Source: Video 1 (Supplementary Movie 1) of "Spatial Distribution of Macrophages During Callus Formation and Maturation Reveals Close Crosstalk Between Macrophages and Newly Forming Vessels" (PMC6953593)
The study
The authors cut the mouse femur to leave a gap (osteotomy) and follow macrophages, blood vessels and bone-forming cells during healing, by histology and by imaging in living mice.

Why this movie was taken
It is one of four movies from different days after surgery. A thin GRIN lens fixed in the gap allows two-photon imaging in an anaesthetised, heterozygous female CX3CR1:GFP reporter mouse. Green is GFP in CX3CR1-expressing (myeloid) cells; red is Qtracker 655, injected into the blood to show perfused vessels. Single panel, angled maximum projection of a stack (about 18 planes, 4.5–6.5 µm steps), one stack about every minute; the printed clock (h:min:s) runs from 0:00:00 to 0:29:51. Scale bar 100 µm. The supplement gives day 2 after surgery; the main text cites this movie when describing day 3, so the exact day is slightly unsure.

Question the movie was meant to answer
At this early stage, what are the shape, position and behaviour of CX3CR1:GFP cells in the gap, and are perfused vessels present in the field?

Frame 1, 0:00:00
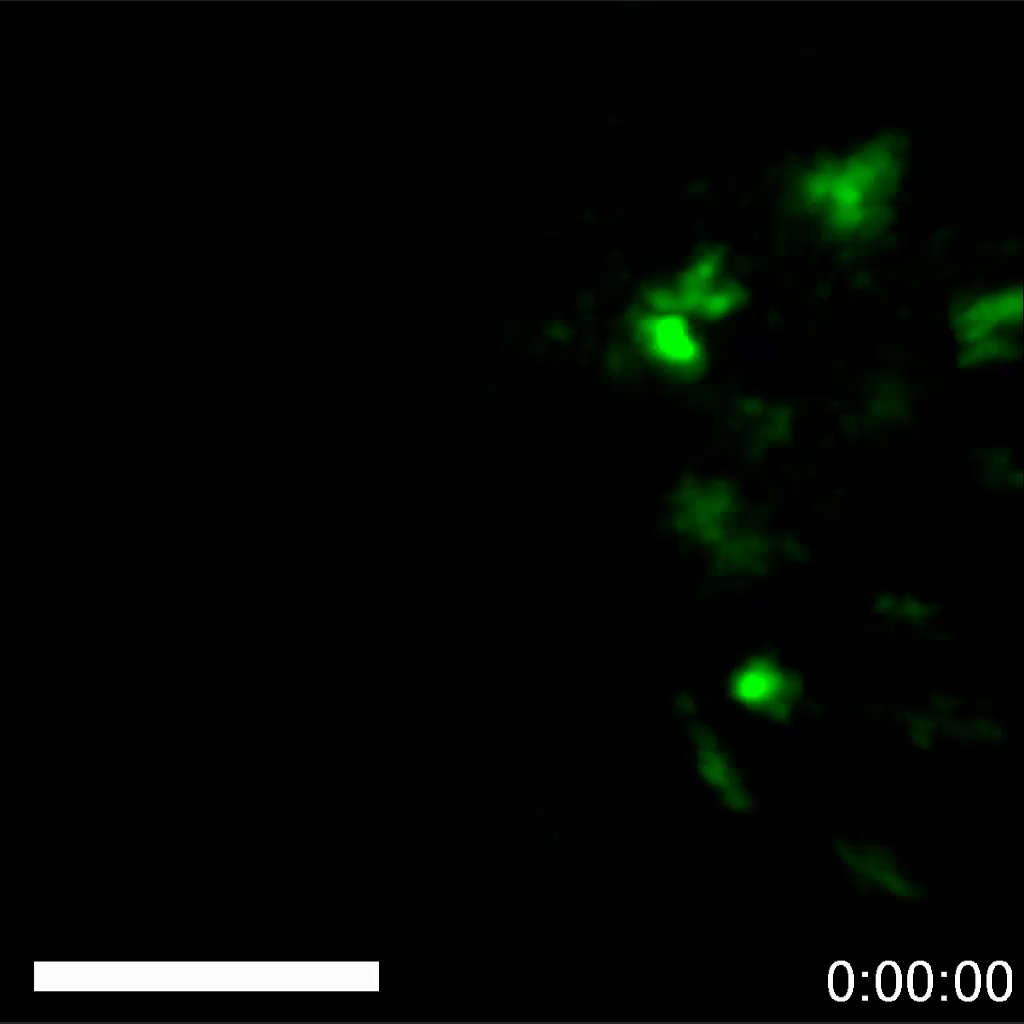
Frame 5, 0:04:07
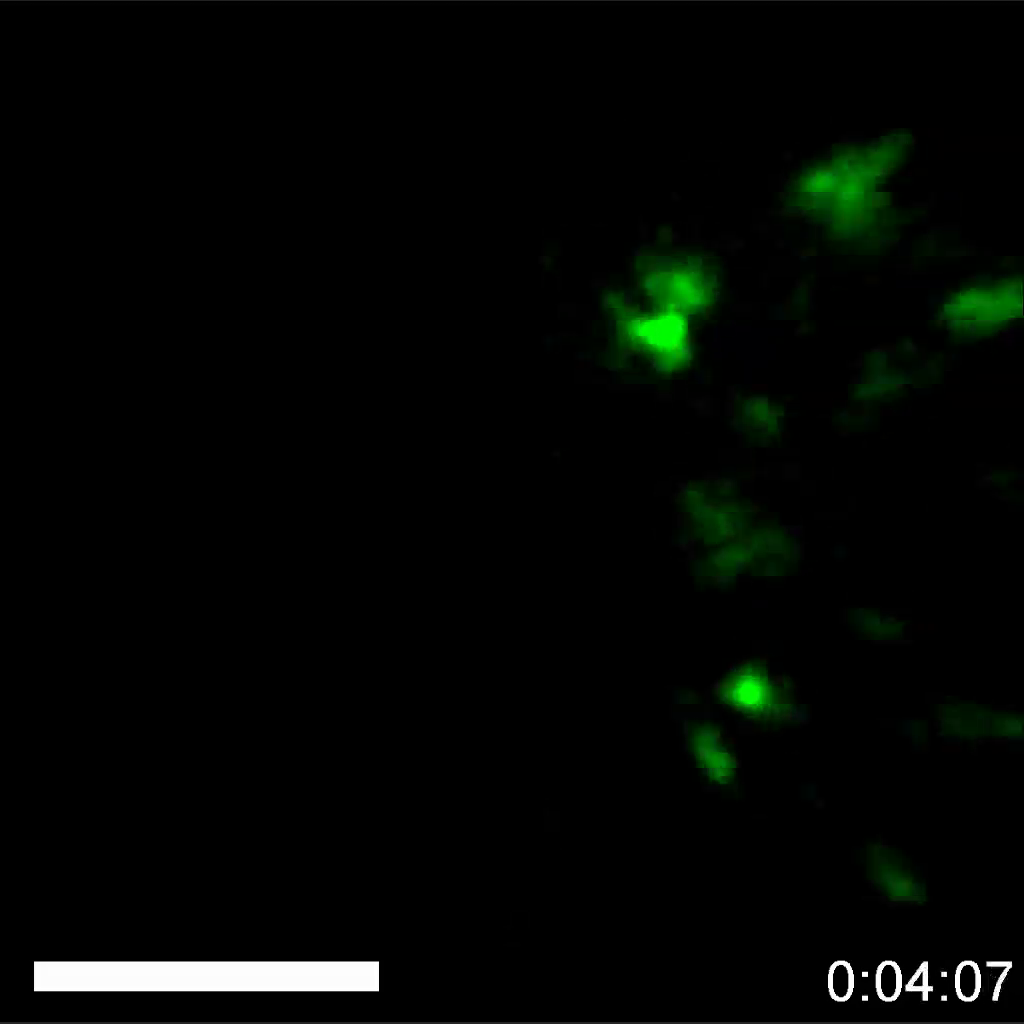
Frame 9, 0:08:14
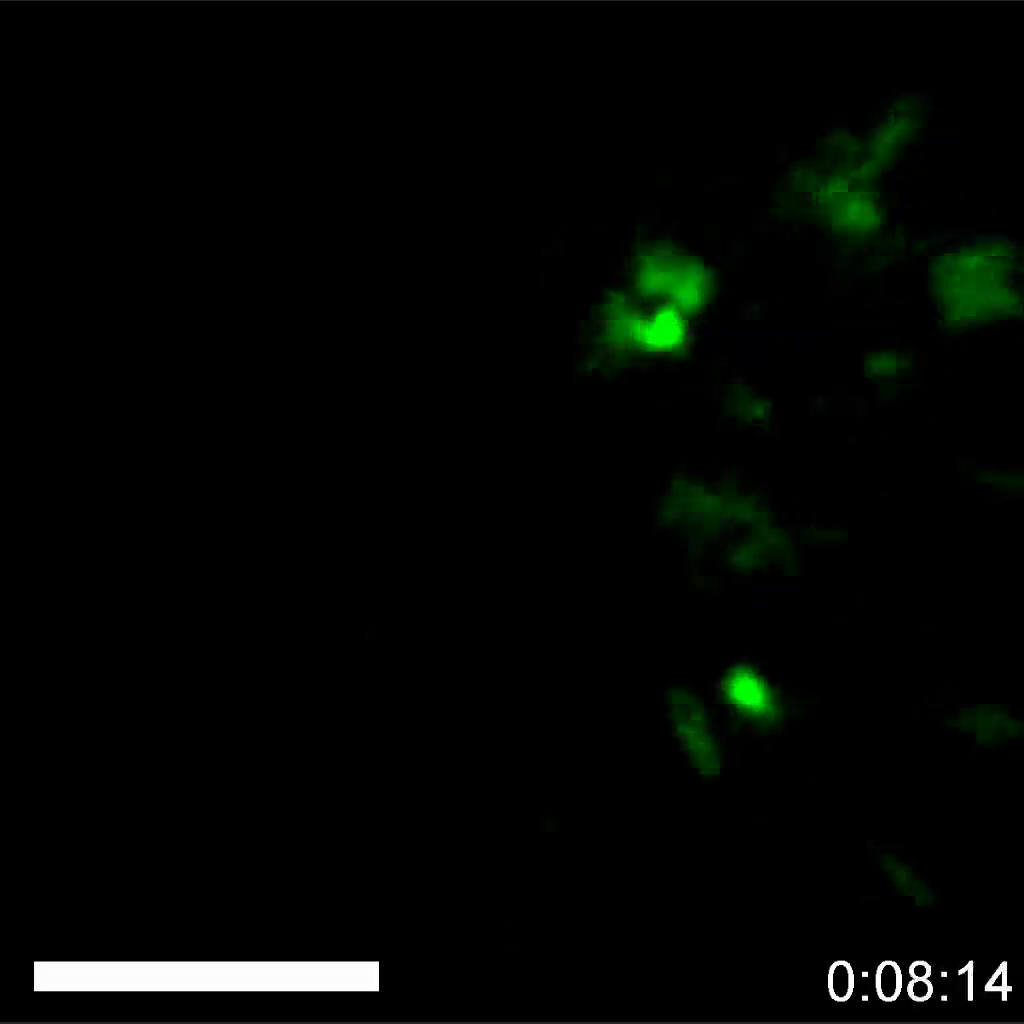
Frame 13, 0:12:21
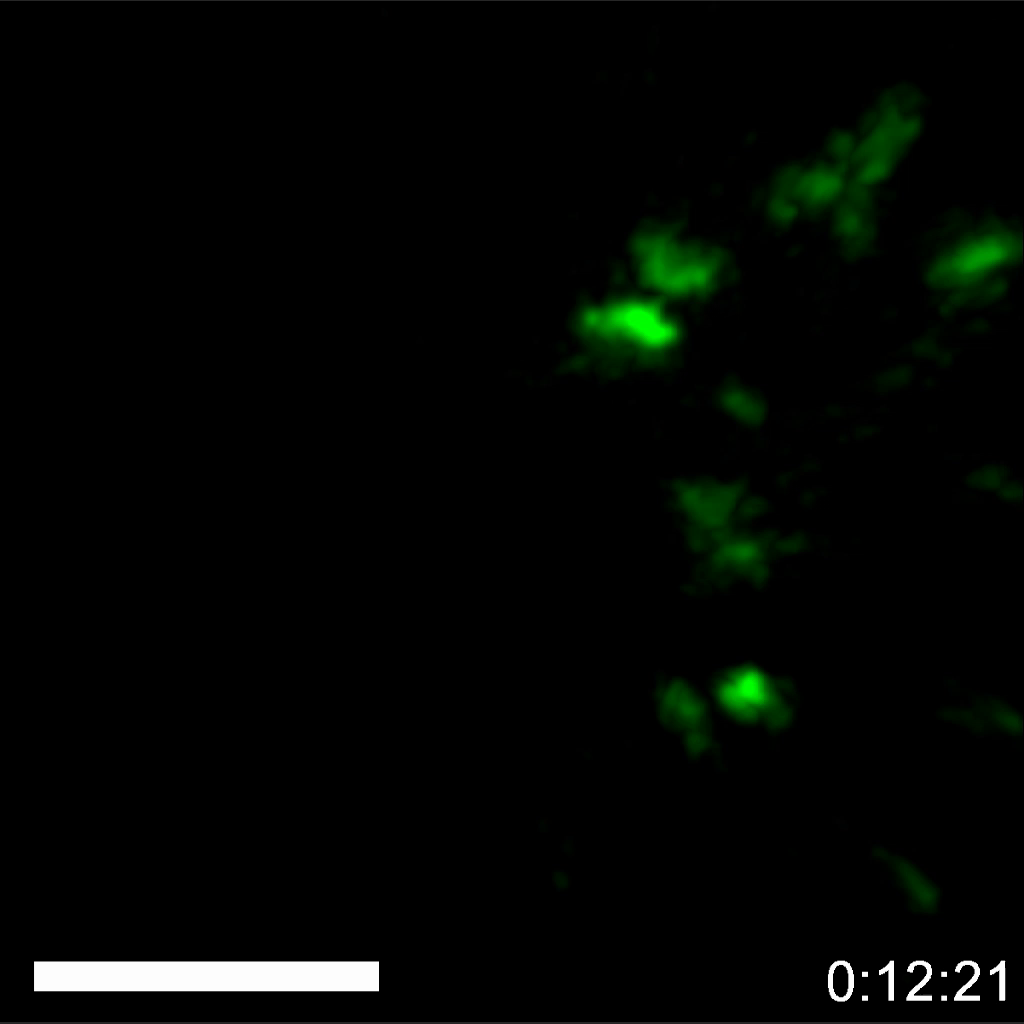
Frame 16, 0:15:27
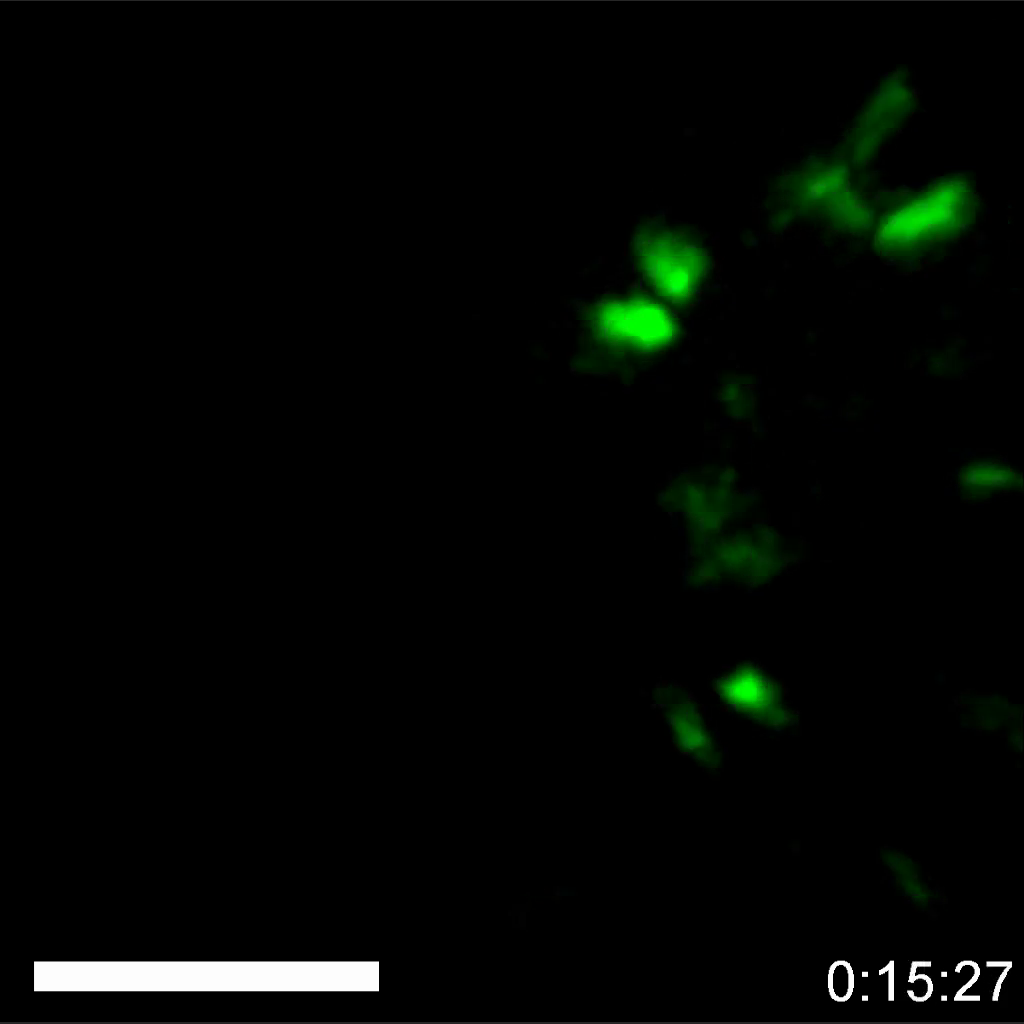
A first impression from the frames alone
The close pair diverges within a shared drift rather than moving in opposite directions. Seen: from first to last frame, rough positions put the brightest cell about 23 µm toward the cell-poor side and 9 µm away from the broad cell, and the neighbour about 6 and 15 µm the same ways. Their net paths differ by roughly 45 degrees, not 180. The small dim body creeps about 11 and 4 µm, almost parallel to the brightest cell, while the broad dim cell barely moves. This weakens the contact-repulsion reading in my summary. Inference: either the cells follow a common cue toward the cell-poor region, or the clot here is deforming (fibrin retraction or shear) and carrying cells, with the broad cell in a fixed part. A fixed reference cell excludes rigid drift but not local strain.

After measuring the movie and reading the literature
Two touching immune cells move together, then part
In the early bone gap of one living mouse, two touching green immune cells first shift the same way for about a quarter of an hour and then part; separate crawling is the likeliest reason, but with so few cells and a flattened picture the cause was not tested.

What cannot be tested comes first: there are no passive markers, no unprojected stacks and no inhibitors, so the cause of these movements is open. The event is one pair in one movie.

The displacements listed by the first reader are real. Over half an hour the brightest cell travels 22 µm up and left, its neighbour 17 µm mostly upward, and the small dim body 11 µm parallel to the brightest cell, while the broad dim cell moves under 2 µm. The pair's net paths differ by 49°, robust to smoothing and threshold.

The angle carries less meaning than was placed on it. While the pair touches, it moves nearly together (23° apart); after a dark gap opens the paths differ by 71°. Along the line joining them the cells do move in opposite senses, +10.8 and -3.6 µm. So the angle neither weakens nor supports contact repulsion. Nor does it show a shared drift: two random headings lie this close in 27% of cases. Six of seven movers head into the left half, but p is about 0.08, and other bodies are still.

Clot deformation is not excluded. A linear field over eight bodies predicts poorly (Q2 0.057, against a median 0.78 for a planted field), yet beats 94% of shuffles (p 0.059), an effect lost when the fast cell is added. A patch about 30 µm wide nearly accounts for the brightest cell, the small body and the still reference. It misses the neighbour by 15 µm, so smooth carriage does not explain the divergence itself. The step-synchrony test between the pair is negative but blind to steady drift. No clear local sharing is seen in three other movies, with a weak positive in one.

For crawling, the brightest cell extends a lobe that becomes its body and the neighbour changes shape. That is two cells, and the mechanism is inferred.

The projection adds doubt. Bodies are stretched along lines from the image centre, and the neighbour's late move is 10.0 µm along such a line against 4.1 µm across it, so part of it may be motion in depth. The brightest cell's path runs mainly across these lines.

The paper already says these cells are motile; its live-imaging figure shows stills only. The nearest known study scores fly macrophage pairs after contact. The observation stands; the interpretation cannot be settled here, and interest is low.

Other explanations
Not mutually exclusive, so probabilities do not sum to 1.
1. Common cue toward the cell-poor side as a contributor: about 35%. For: 6 of 7 movers head left. Against: p about 0.08; D, E and T near still; Q rightward; different time courses.
2. Clot retraction or shear carrying some bodies: about 15%. For: Q2 p 0.059, S parallel to B, S-D and N-S step correlations, and a 30 µm patch nearly fits B, S and D. Against: N missed by 14-16 µm; Q2 0.057 against 0.78 (0.40-0.91) for a planted linear field; bodies within 60 µm are not more alike than shuffled (8 pairs, p 0.46). So it is poor for the pair's divergence but open for B and S.
3. Contact repulsion: about 12%. For: parting with opposed motion on the joining axis after the gap opens. Against: 1 event, no recoil seen, 1 min sampling, contact in projection only. The 49° net angle neither weakens nor supports it: fly macrophages are scored by change of heading after contact and separate within minutes.
4. Depth motion as a contributor to N's late path: about 40%. For: bodies are stretched radially about the image centre (median 17.5° off radial; 16.3°, 15.1° in Movies 2, 4; 45° by chance); N's late step is 10.0 µm radial, 4.1 tangential, its rod axis 50-61° against radial about 58°. Against: elongation is weaker in Movie 3 (32.5°), and motion in Movies 2-4 is not radially biased (0.65-0.68 against 0.64). B is mostly tangential (-8.9, -12.6 against -4.3, -0.6), so in-plane.
5. Stage drift: under 3%.

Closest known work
Nearest for the event: PMC8321020 (opened, passages): fly macrophage pairs in contact, 24 control interactions, scored by change of heading. Same: touching then altered headings. Differs: organism, many events, finer sampling.
PMC6953593 (opened, passages): same movie, motile cells reported, no directional analysis. What is left as new is one pair's track in a mouse bone gap.
PMC5735140 (opened, passages): the imaging method, stable field, 0.8 µm lateral and 5.2 µm axial resolution for a 350 µm lens (a different lens from this study's).
PMC4398973 (opened, passages): contact inhibition in fly blood cells, kinematics within minutes.
PMC6478854 (opened, passages): macrophages respond to matrix displacement in collagen in vitro; comparison speeds.
PMC7917198 (opened, passages): directed macrophage migration to zebrafish wounds.
PMC10449797 (abstract opening only): platelet-driven clot contraction.

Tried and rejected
Rigid drift: D moves 1.8 µm. The 7-13 µm phase-correlation shift for Movie 1 goes the other way on paper but is not trusted, since moving cells dominate a sparse field.
Linear strain: predicts poorly, but my earlier wording that it lies inside the shuffled range was too kind; p is 0.059.
Movie 4 local coherence (0.45 under 30 µm) falls to 0.16 after subtracting the window median; mostly field shift, not wholly removed.
Automatic tracking in Movie 1 gave 12 windows; its pair cosine was +0.54 at 30-60 µm (5 pairs), -0.12 at 60-120 and -0.62 beyond. Too few, but the first number favours local sharing.
N rear edge unusable, band overlaps B; early S edges contaminated by a neighbour.
Vanishing-point fit in Movie 1 (611, 364) unreliable, image centre used instead; the radial split of N rests on that choice.
Watershed could couple B and N while they touch (frames 1-9), which may exaggerate their early co-motion.

